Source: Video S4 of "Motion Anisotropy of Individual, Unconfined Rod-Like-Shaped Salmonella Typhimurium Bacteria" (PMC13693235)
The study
The authors track single Salmonella Typhimurium moving freely in liquid, away from surfaces, and compare each cell's displacement with the direction of its long axis.

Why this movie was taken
It is one of three example recordings made at a high frame rate to follow wild-type bacteria in finer detail. The bacteria carry a plasmid for constant GFP expression, so the cell body is bright on a dark background; flagella are not labelled. Single panel, widefield fluorescence, grey scale, 63x oil objective, room temperature, probably in PBS about 30 µm above the dish surface. The focal plane is fixed, so the image is a 2D projection of 3D motion and apparent size, shape and brightness can change as cells tilt or leave focus. Stated rate for this group is 250 frames per second (4 ms per frame); no clock is printed. Scale bar 2 µm. The bacterium of interest is not marked in the frames seen.

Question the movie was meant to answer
How is a bacterium's long axis oriented relative to its direction of movement, and how does this change over time?

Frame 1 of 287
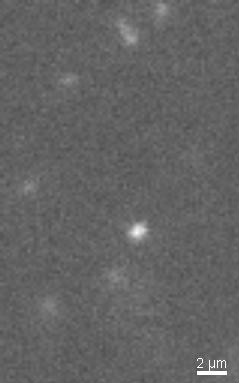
Salmonella Typhimurium is a rod that swims with several long helical flagella anchored around its body, each turned by an ion-driven rotary motor. In work on Salmonella and E. coli, counterclockwise rotation gathers the filaments into a bundle that pushes the cell forward, while the body counter-rotates and often wobbles. When CheY-P makes motors switch to clockwise, the bundle loosens and the cell reorients. At this scale viscosity erases inertia, so a cell stops almost as soon as thrust does, and thermal motion jostles and turns it. A rod also meets less drag lengthwise than sideways, so even passive drift should slightly favour the long axis. The experiment asks how closely body axis and displacement align, at 4 ms steps.

Constitutive GFP fills the cytoplasm, so only bodies are visible, suspended at different depths. One cell near the top lies fairly flat, showing an elongated body about 2 µm long. The brightest cell is compact, roughly 1.3 µm across; probably its rod is tipped toward the optical axis, stacking GFP along the line of sight, though a short or strongly expressing cell would look similar. The fainter, blurred cells are probably out of focus. A single frame cannot yet distinguish swimming from diffusing.

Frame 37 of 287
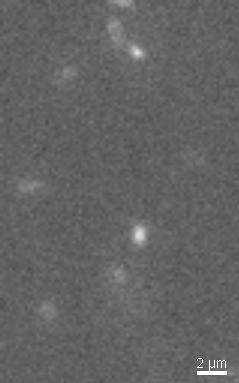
One cell is now clearly swimming. The Salmonella that began at the top edge travels about 3 µm past the flat-lying rod in roughly 0.14 s, a net speed near 23 µm/s, whereas diffusion should carry a rod this size only about half a micrometre. Its flagella are probably bundled and pushing, though they are unlabelled. Its path zigzags, and its projected long axis swings from roughly along the path to strongly across it and back to oblique. Body wobble from an off-axis bundle, with counter-rotation, would explain this; a brief reorientation is possible too. Its brightening probably reflects tilting or entry into focus. Its image meets the neighbour's midway, but projection cannot establish contact.

The flat rod drifts about 0.8 µm, largely sideways to its axis, perhaps carried by local flow. The brightest cell shifts only about 0.2 µm while its short projected axis turns, consistent with thermal motion of a tipped rod without sustained in-plane thrust.

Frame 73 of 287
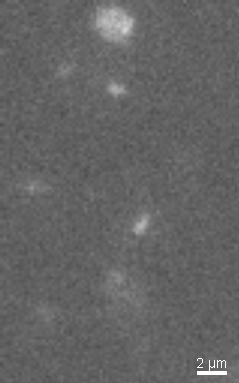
The swimmer keeps its thrust, covering about 2.8 µm in 0.14 s, a net speed near 20 µm/s, so its flagella are probably still bundled. Its track has now weaved to the same side three times, about 100 ms apart and roughly half a micrometre from side to side, and the cell brightens once in each weave, as if nearing the focal plane. A helical path seen from the side would look like this, as expected if an off-axis bundle swings the cell around its line of travel. On top of this slow weave, the projected body repeatedly lies oblique or nearly crosswise to its travel. Repeated swings without a stop favour body wobble over a single tumble, though tilt foreshortens so short a rod and makes its axis uncertain.

A second Salmonella enters at the top edge, turns intensely bright, then spreads into a disc about 2.5 µm wide. It has not swollen; it has probably moved out of the focal plane, quickly enough to suggest swimming in depth. Its blur now hides the flat rod's position.

The formerly brightest cell looks longer and dimmer, supporting the earlier tipped-rod reading as it levels out. It shifts about 0.7 µm, roughly lengthwise, still within reach of diffusion. The fainter cells share no common drift, which weakens my earlier flow suggestion.

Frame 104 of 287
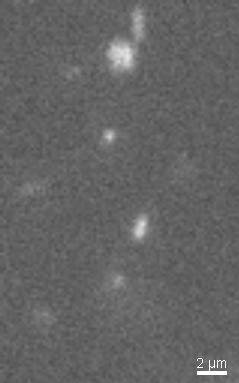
Two Salmonella now swim the same way while neighbours barely move, which points to flagellar thrust rather than flow. The leading swimmer advances about 3.1 µm in 0.12 s, a net speed near 25 µm/s, but its projected speed varies severalfold between successive 20 ms steps. Its body goes from crosswise to oblique to nearly compact, so wobble probably tips it in and out of the plane; tilt now leaves its axis hard to judge.

The second swimmer confirms itself by moving 2.2 µm in-plane, slowly at first and then near 25 µm/s, perhaps as its path turns from depth into the plane. Its disc widens and dims, then tightens within about 20 ms, suggesting shifts in depth or tilt. As it moves off, it uncovers a rod about 2 µm long, probably the flat-lying cell it hid.

The formerly brightest cell shifts only about 0.3 µm and turns some 20°, about what translational and rotational diffusion predict.

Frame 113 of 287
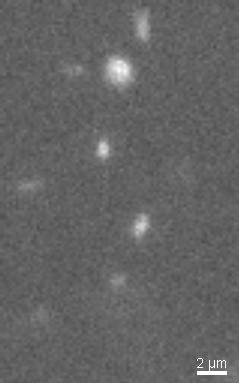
The leading swimmer gives the clearest view yet of a body wobbling while its flagella push, probably as one bundle. It advances about 1 µm in 36 ms (net near 27 µm/s) but unevenly: roughly 0.2 µm in the first 20 ms, while its projected rod swings from compact to nearly crosswise, then about 0.8 µm in the remaining 16 ms, as it passes through compact again and ends roughly along its path. Drag anisotropy, at most about twofold, is too weak to explain this. More likely, an off-axis body circles the thrust axis as it counter-rotates, alternately subtracting from and adding to the projected advance. This swing lasts tens of milliseconds, consistent with the body-roll rates known in swimming enteric bacteria.

The second swimmer also covers about 1 µm, but faster early, so flow or stage movement cannot explain both. Its disc tightens, spreads and tightens again, which fits repeated tilting or depth changes better than steady ascent.

The flat rod drifts about 0.3 µm sideways, within reach of diffusion.

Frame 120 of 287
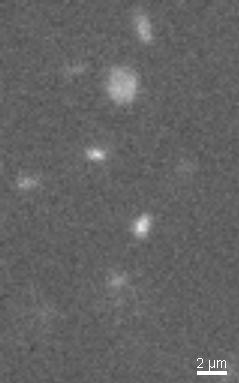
The leading swimmer shows its wobble unusually clearly. Over 28 ms its projected rod turns from roughly along the path, through a compact and brightest stage midway, to nearly crosswise. Brightening while shortening fits a body tipping through the line of sight, stacking its GFP, rather than turning flat in the plane. It covers about 0.55 µm (net near 20 µm/s), first mostly sideways, then forward again over the last 12 ms. This dogleg fits a body circling the thrust axis as it counter-rotates. It was last nearly crosswise about 40 ms ago, so the swing recurs without a stop, favouring wobble over a tumble.

The second swimmer moves steadily, about 1 µm at roughly 34 µm/s. Its disc widens and tightens between consecutive frames, too fast for swimming in depth. The cells beside it do not pulse in step, so a shaking focus is unlikely; rapid rolling or tilting of a rod seen well out of focus fits better.

The flat rod and the formerly brightest cell barely shift, consistent with diffusion.

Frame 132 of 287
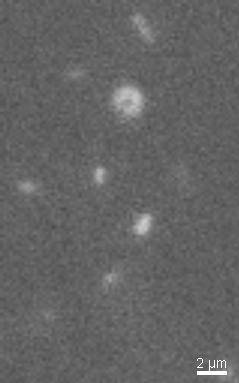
The leading swimmer keeps thrusting through another turn of its body, so its flagella are probably still bundled. Its projected rod starts nearly crosswise to its path, flicks oblique and back within about 16 ms, shortens to a compact spot, then ends along its travel. It advances only about 0.6 µm in the first 32 ms but 0.8 µm in the last 16 ms, as the rod lines up; the net speed is about 30 µm/s. This repeats the earlier slow-while-crosswise, fast-while-aligning pattern, supporting a body circling the thrust axis. Meanwhile the cell crosses from one side of its weave to the other, slipping about 0.8 µm sideways. Two rhythms therefore seem to run together: a weave of about 100 ms and a faster swing of the projected axis, every 45 ms or so.

The second swimmer covers about 1.1 µm, near 24 µm/s and slower than before. Its disc dims, widens, then becomes a tight ring. The ring is a defocus pattern, not cell structure.

The flat rod looks thinner and turns perhaps 15–20° without travelling, within reach of rotational diffusion. The formerly brightest cell barely moves.

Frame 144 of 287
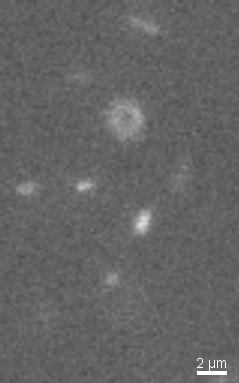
The leading swimmer goes through another body swing under continued thrust, and its motion keeps to two steady rhythms. Its projected rod turns crosswise to its path, shortens to its brightest compact spot midway as it probably tips through the line of sight, then lies roughly along its travel before ending oblique. It advances about 0.5 µm in the first 24 ms and 0.8 µm in the second, fastest just after the compact stage (net near 26 µm/s). So far its projected axis has swung at about 22 Hz, which fits body counter-rotation known in swimming enteric bacteria, while its path now swings back to complete another roughly 100 ms weave. The two rates are not simple multiples, so more than one rotation is probably at work, perhaps body roll plus a slower precession.

The second swimmer keeps pace at about 25 µm/s. Its ring flickers between about 1.9 and 2.6 µm from frame to frame, but on average it is wider than 0.15 s ago, so the cell is probably drifting from focus while also rolling or tilting quickly.

The flat rod turns progressively by nearly 30° while shifting no more than 0.25 µm, bringing its turn to roughly 60° in about 0.13 s. Neighbouring rods typically turn some 15° in that time, so diffusion alone now looks unlikely; weak flagellar torque is possible.

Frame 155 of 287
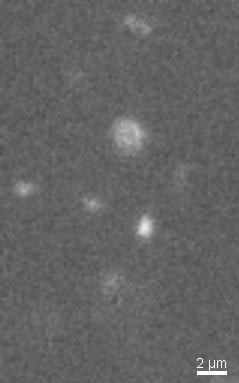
The leading swimmer repeats its body swing a third time while its unlabelled flagella keep pushing, covering about 1.3 µm in 44 ms (net near 30 µm/s). Its projected rod goes from crosswise, through a compact stage, to roughly along its path, then back to crosswise within the last 8 ms or so. It sidesteps while crosswise and advances fastest while aligning. The compact stage returns about 40 ms after the last one, in keeping with the steady axis swing and the body-wobble reading. This time it is dim, but it has dimmed near this side of its weave before, so it is probably cycling in depth rather than leaving focus for good.

The second swimmer holds about 25 µm/s, while its disc alternately tightens and widens within 4–8 ms, as before.

The flat rod slips about 0.4 µm roughly lengthwise, the low-drag direction, though this is on the large side for diffusion. The brightest cell shifts similarly while its image turns, shortens and brightens, as if tipping again.

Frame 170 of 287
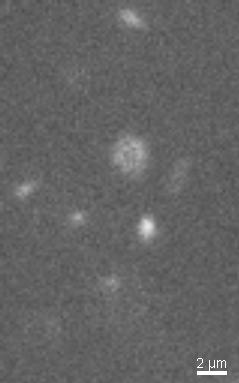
The leading swimmer completes another body swing, then almost stalls in the image plane. Its projected rod turns from crosswise to its path into a sharp, bright spot, then lies roughly along its travel as it covers about 1.1 µm in 24 ms. Over the last 28 ms it gains only 0.2 µm net, zigzagging while the rod shortens, returns crosswise and ends as a dim spot. The stall falls where its weave reverses, so a body circling its thrust axis could briefly cancel forward motion; it is longer than most slow phases, so a short loss of thrust is also possible. The bright spot, probably a tipped rod, comes about 40 ms after the last compact stage, with another compact view 20 ms later. Its apparent length has cycled near 45 Hz for some time, so the rod probably shortens about twice in each axis swing.

The second swimmer keeps thrusting at about 23 µm/s.

The flat rod slips another 0.5 µm, mostly lengthwise and against both swimmers, making about 0.9 µm in 0.1 s. That is large for diffusion and follows its unusually large turn, so weak propulsion looks more plausible than shared flow.

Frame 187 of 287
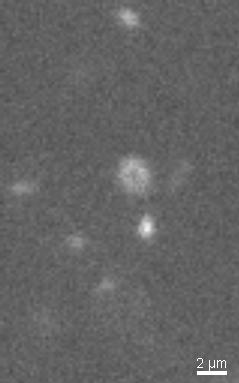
The leading swimmer was only briefly slowed: it covers about 1.6 µm in 68 ms (net near 23 µm/s) along its earlier course, so its flagella probably remain bundled. A tumble or lasting turn into depth now looks less likely. Progress is still uneven. The cell gains about 0.65 µm in 36 ms, then its image jumps roughly 0.75 µm, forward and sideways, in 8 ms, and it then slows again. No neighbour jumps with it. That burst is too fast for steady thrust, so body swing probably adds to it, though the faint blur makes the centre uncertain. It leaves the cell at the far side of its weave, on the same roughly 100 ms schedule, so the slowdown did not break that rhythm. The body looks dim and never clearly elongated for long, probably from defocus and tilt, so the faster axis swing cannot be judged here.

The second swimmer advances steadily near 20 µm/s; its disc tightens, widens and tightens while the neighbours show no matching change, making tilt or depth movement likelier than shared focus vibration here.

The flat rod shifts only about 0.2 µm while its image shortens, so its earlier slip has not continued, though diffusion alone still explains its large turn poorly.

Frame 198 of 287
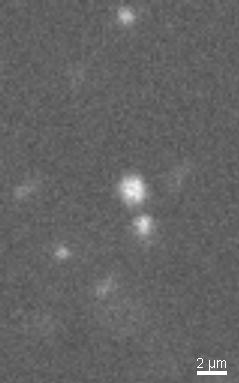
The leading swimmer is wobbling readably again under continued thrust: it covers about 1.2 µm in 44 ms (net near 27 µm/s), which fits a flagellar bundle that has stayed together since the earlier slowdown. Its blur sharpens within 8 ms into a compact, bright spot, probably a tipped rod coming into focus. The body then lines up with its path as it surges about 0.5 µm in 8 ms, swings nearly crosswise while slipping mostly sideways, and ends compact but dim. Compact views about 36 ms apart fit the earlier axis rhythm, though the dim one may partly reflect defocus. The surge outpaces the mean speed, so body swing probably adds to thrust.

The second swimmer holds about 22 µm/s toward the formerly brightest cell; projection cannot show whether they share a depth. Its disc tightens repeatedly without matching pulses in its neighbours; over the past 0.4 s the pulses recur about every 11 ms, near 90 Hz. This favours its own roll or tilt. A rod looks much the same every half turn, so the body itself may roll at about 45 Hz.

The flat rod and the formerly brightest cell shift only 0.2–0.3 µm, as diffusion predicts.

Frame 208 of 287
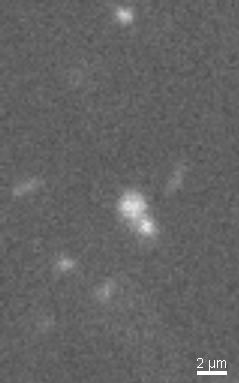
The leading swimmer keeps advancing in bursts, as a wobbling body pushed by a flagellar bundle would. It covers about 0.75 µm in 40 ms (net near 19 µm/s), almost all of it between 8 and 28 ms, while its dim, blurred body looks slightly drawn out along the path. It then turns compact and swings crosswise while slipping about 0.2 µm sideways. The aligned-fast, crosswise-slow pattern recurs. Compact views come only about 28 ms apart here, but over the recording so far the axis swing has kept close to 24 Hz, so single gaps are a poor gauge of the wobble rate.

The second swimmer holds about 26 µm/s, pausing briefly as its disc becomes tightest and brightest, then moving on as it spreads within 8 ms; tipping through the line of sight could explain both. Its blur now overlaps the formerly brightest cell's image. That cell shifts only about 0.2 µm, within diffusion, and the swimmer is not deflected, so nothing shows a collision; they may lie at different depths.

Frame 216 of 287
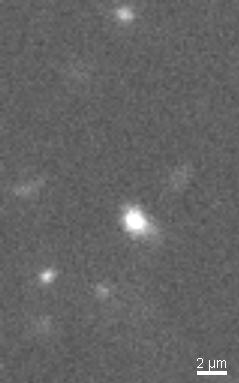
The leading swimmer makes its fastest sustained advance of recent notes, about 1.5 µm in 32 ms (net near 46 µm/s), as its body lines up with its travel. It briefly looks compact, then draws out and rotates until its long axis lies close to the path, sharpening and brightening as it probably enters focus. The aligned-fast pattern holds, but this time with little pause. Body swing and a centre shifting as the rod tilts probably add to thrust. Its path now splits from the second swimmer's by roughly 60°. The cell is crossing to the other side of its weave, on the same roughly 100 ms schedule, so this is probably wobble rather than a real turn.

The second swimmer covers about 1 µm (near 33 µm/s) as its ring collapses into a tight, intense spot. The tightening precedes full overlap with the formerly brightest cell and lasts at least 16 ms, suggesting tilt or movement into focus rather than summed light alone. Neither cell is visibly deflected, so contact remains unsupported. Other neighbours barely shift, arguing against flow.

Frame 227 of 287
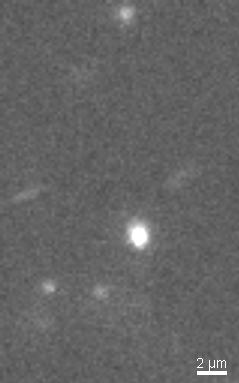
The leading swimmer has swung back onto roughly the second swimmer's heading, so the 60° split was probably part of its wobble, not a lasting turn. It covers about 0.75 µm in 44 ms (net near 17 µm/s), slower than the last burst. In the first 20 ms it gains only about 0.2 µm, mostly sideways, while its rod flips within 8 ms from oblique to nearly crosswise and then shortens. Over the next 24 ms it advances about 0.65 µm with the body oblique, then compact and dim. A body carried around the thrust axis by a still-bundled set of flagella explains this without a tumble.

The second swimmer pauses for about 8 ms, then advances about 1 µm overall (near 23 µm/s). Its bright core ends slightly elongated along its travel, probably because the rod is near focus, though saturation and superposed light limit that reading. The formerly brightest cell can no longer be resolved separately; the swimmer's smooth passage gives no sign of contact.

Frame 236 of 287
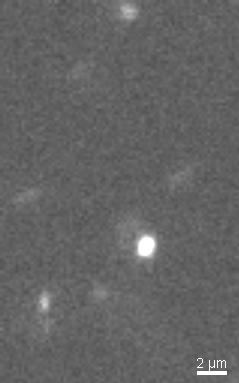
The leading swimmer completes another readable body swing under continued thrust, so its flagella are probably still bundled. It gains only about 0.35 µm in the first 16 ms as its projected rod turns crosswise, passes through a compact, bright stage that fits tipping through the line of sight, then lies roughly along its path while covering about 1 µm in the next 16 ms (net near 29 µm/s overall). Compact views come about 24 ms apart, close to the 22 ms cycle of its apparent length so far, so the rod probably shortens about twice in each axis swing.

The second swimmer holds about 24 µm/s, now probably near focus. Its saturated core leans first to one side of its path, then the other, and repeats the lean after about 20 ms. That is about twice the spacing of its earlier disc pulses, as expected if the disc tightened twice per body roll, though a core this compact makes its axis uncertain.

As it moves off, it uncovers a faint, broad disc, probably the formerly brightest cell, now well out of focus. The two therefore probably lie at different depths, which argues against contact.

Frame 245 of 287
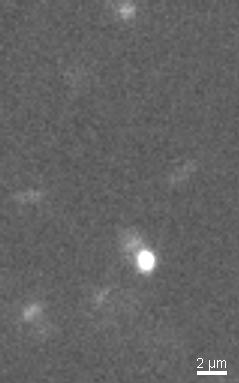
The leading swimmer swings its body again while still advancing, so its flagella probably keep pushing as a bundle. It covers about 1.1 µm in 36 ms (net near 30 µm/s). Its projected rod turns from roughly along the earlier path, through a compact, bright stage that fits tipping through the line of sight, to crosswise, then oblique along its new displacement. The first 20 ms bring about 0.5 µm of mostly sideways slip; forward motion resumes late, giving about 0.7 µm in the last 16 ms. The sideways slip carries the cell across its weave on the usual roughly 100 ms schedule, so wobble explains this dogleg better than a turn.

The second swimmer holds about 27 µm/s. Its core's lean now flips and returns within about 8 ms, weakening my suggestion of a regular body roll; saturation and overlapping light may distort it.

The faint disc behind it tightens and follows by roughly 0.7 µm, too far for typical diffusion. My identification of it as the formerly brightest cell is therefore uncertain: it could be a cell dragged by or moving with the swimmer, or an optical ghost, so separate depths are no longer well supported.

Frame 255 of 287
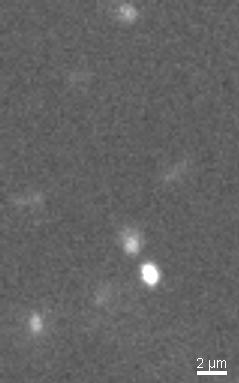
The leading swimmer goes through another body swing while its flagella, unlabelled but probably still bundled, keep pushing. It gains only about 0.1 µm in the first 20 ms, while its projected rod turns crosswise and then shortens to a bright, compact spot, as if tipping through the line of sight. It then covers about 0.7 µm in the next 20 ms as the rod opens obliquely and ends along its travel, again slow when crosswise and fast when aligning (net near 20 µm/s). Its displacement also rejoins the second swimmer's heading, so the last dogleg was probably wobble rather than a turn.

The second swimmer holds about 24 µm/s, its bright core drawn out slightly along its path.

The cell behind it now brightens, tightens and stays put as the gap widens from about 1.5 to 2.5 µm. This argues against lasting drag or an optical ghost and makes the formerly brightest cell its likeliest identity. If so, it lies about 1.5 µm from where it was last clear, roughly 0.17 s ago, forward along the swimmer's course and across to its other side. That is several times its usual diffusive shift, so the swimmer may have pushed it briefly in passing, though the glare hid the moment. Its brightening fits tilting or approaching focus.

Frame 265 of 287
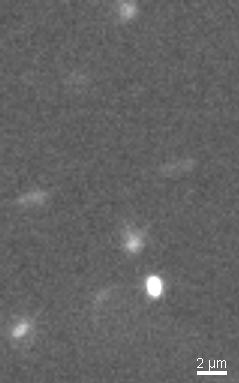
The leading swimmer turns its body again while its flagella, probably still bundled, keep pushing, and its advance is again delayed until late in the swing. It gains only about 0.2 µm in the first 20 ms as its projected rod rotates from roughly along its earlier path to nearly crosswise. The rod then shortens to its brightest, compact spot, as if tipping through the line of sight, and opens out along its new displacement while covering about 0.7 µm in the last 12 ms. Body swing probably adds to thrust in that surge, since the net speed is near 29 µm/s. Its displacement now diverges from the second swimmer's by almost a right angle. It is again crossing its weave about 100 ms after the last such crossing, so this is probably wobble rather than a turn.

The second swimmer holds about 21 µm/s, its core within about 20° of its travel, a much tighter alignment. The cell it passed stays behind, arguing further against lasting drag.

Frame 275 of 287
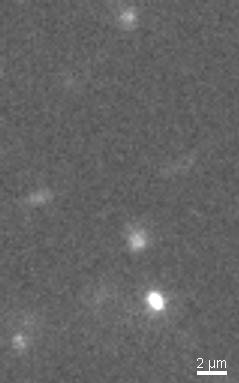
The second swimmer now shows a body swing of its own while its flagella keep pushing, free of overlapping light. Its bright core starts close to its path, leans about 30° to one side, crosses to a similar lean on the other side, then flips back within about 8 ms. One lean-to-lean cycle takes roughly 28 ms, but over the last 0.2 s the core has swayed from side to side nearer every 24 ms, about 42 Hz. That is close to half the rate of its earlier disc pulses and partly restores the body-roll reading I had weakened, although a saturated core makes thin evidence. It covers about 1 µm in 40 ms (near 24 µm/s) without stalling, so its wobble is probably narrower than the leader's.

The leading swimmer swings back onto that same heading, so its near right-angle divergence was probably wobble rather than a turn. It gains little for 20 ms as its projected rod goes compact, crosswise and oblique, then covers about 0.6 µm in the next 20 ms, ending compact and dim.

The cell left behind shifts about 0.35 µm away from the swimmer, within reach of diffusion and further against lasting drag.

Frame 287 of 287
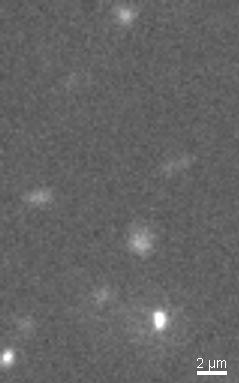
Both Salmonella keep swimming to the end of the recording, each covering about 1.3 µm in 48 ms (net near 27 µm/s), so neither shows a sustained stop. The leading swimmer swings its body again: the projected rod goes from roughly along its path through a compact view to crosswise, then sharpens and brightens, probably entering focus. It ends oblique, closer to its displacement, while covering 0.7 µm in the last 16 ms. That surge veers about 50–60° from the second swimmer's heading. Earlier veers recurred every 100 ms or so and swung back, and this one comes on schedule, so wobble is likelier than a turn, although the movie ends before it can return.

The second swimmer advances steadily as its core leans to alternate sides of its path by up to about 25°. Similar leans recur every 16–24 ms, and the core's side-to-side sway still keeps near 42 Hz. Narrower body swings probably keep its axis better aligned with its motion than the leader's.

The cell left behind blurs and shifts only 0.3 µm, consistent with diffusion, including in depth.

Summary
Salmonella swims by turning helical flagella. In other work these form a bundle that pushes while the body counter-rotates and is pushed off axis, so it wobbles [PMC6126814]. Here only cytoplasmic GFP is visible, so bundling is inferred. Over about 1.15 s, two cells swim while their neighbours mostly jiggle, which argues against shared flow.

The leader starts at the top edge and nets about 25 µm, near 22 µm/s. It slows briefly around 0.65–0.68 s (before frame 170) but shows no sustained stop. Two steady rhythms run through its motion: its path weaves about half a micrometre from side to side at 10 Hz, brightening once per weave, and its projected axis swings at about 24 Hz as it advances in bursts. Its sharp veers, including the last at about 1.14 s, fall in step with the weave, favouring wobble over tumbling.

The second swimmer enters between 0.14 and 0.29 s, mostly as a broad defocused disc that pulses near 90 Hz, and tightens near 0.86 s. It then holds about 22–24 µm/s on a straighter course, passing a neighbour without visible deflection; that neighbour probably reappears about 1.5 µm away. The flat-lying rod and the formerly brightest cell otherwise mostly move as diffusion predicts, except that the rod turns about 60° and then slips about 0.9 µm lengthwise between 0.44 and 0.68 s.

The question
The movie answers this partly. Over long stretches a swimmer's course is steady, but its projected axis does not simply follow it. When the leader looks elongated, its axis lies within 30° of its course in about a third of frames and beyond 60° in about two fifths, and it advances at about 30 µm/s when aligned but 16 µm/s when crosswise (compare crosswise at 120 with aligned at 236). The second swimmer stays closer to its path, within about 30° once in focus (frames 225–287), though its saturated core makes the axis uncertain. The flat rod moves largely sideways early (1–37) and lengthwise later (144–170), too few steps to test drag anisotropy. Projection, tilt and defocus can mimic or hide angles, so crosswise views are not exact 3D orientations.

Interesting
First, the two swimmers have similar mean speeds, although late in the movie the leader strays about three times farther sideways. Bundle position or body length could set wobble without greatly changing speed. I am fairly sure of the speeds and of this late contrast, less of the earlier one, because the second cell was long defocused. Labelling flagella and tracking in 3D would test this.

Second, the leader keeps two rates, about 10 and 24 Hz, that are not simple multiples. Its brightness cycles a quarter turn out of step with the weave, as on a helical path through depth. One rate may be body roll and the other a slower precession of body and bundle; the movie cannot say which. The second swimmer's disc pulses near 90 Hz and its later sway near 42 Hz could be one roll seen twice per turn, but the sway is weaker evidence. Faster 3D imaging with flagella labelled, at varied viscosity, should separate these rotations.

Third, only two of eight or nine visible cells swim clearly. The others may lack flagella, have sheared or idle flagella, or have low motor energy; Salmonella is known to express flagellin heterogeneously [PMC7355505]. The flat rod's turn and slip exceed what its neighbours do, so weak or intermittent thrust is possible. The sample is small, and swimming in depth could be missed. Flagellin staining with a membrane-potential dye, cell by cell, would separate these.

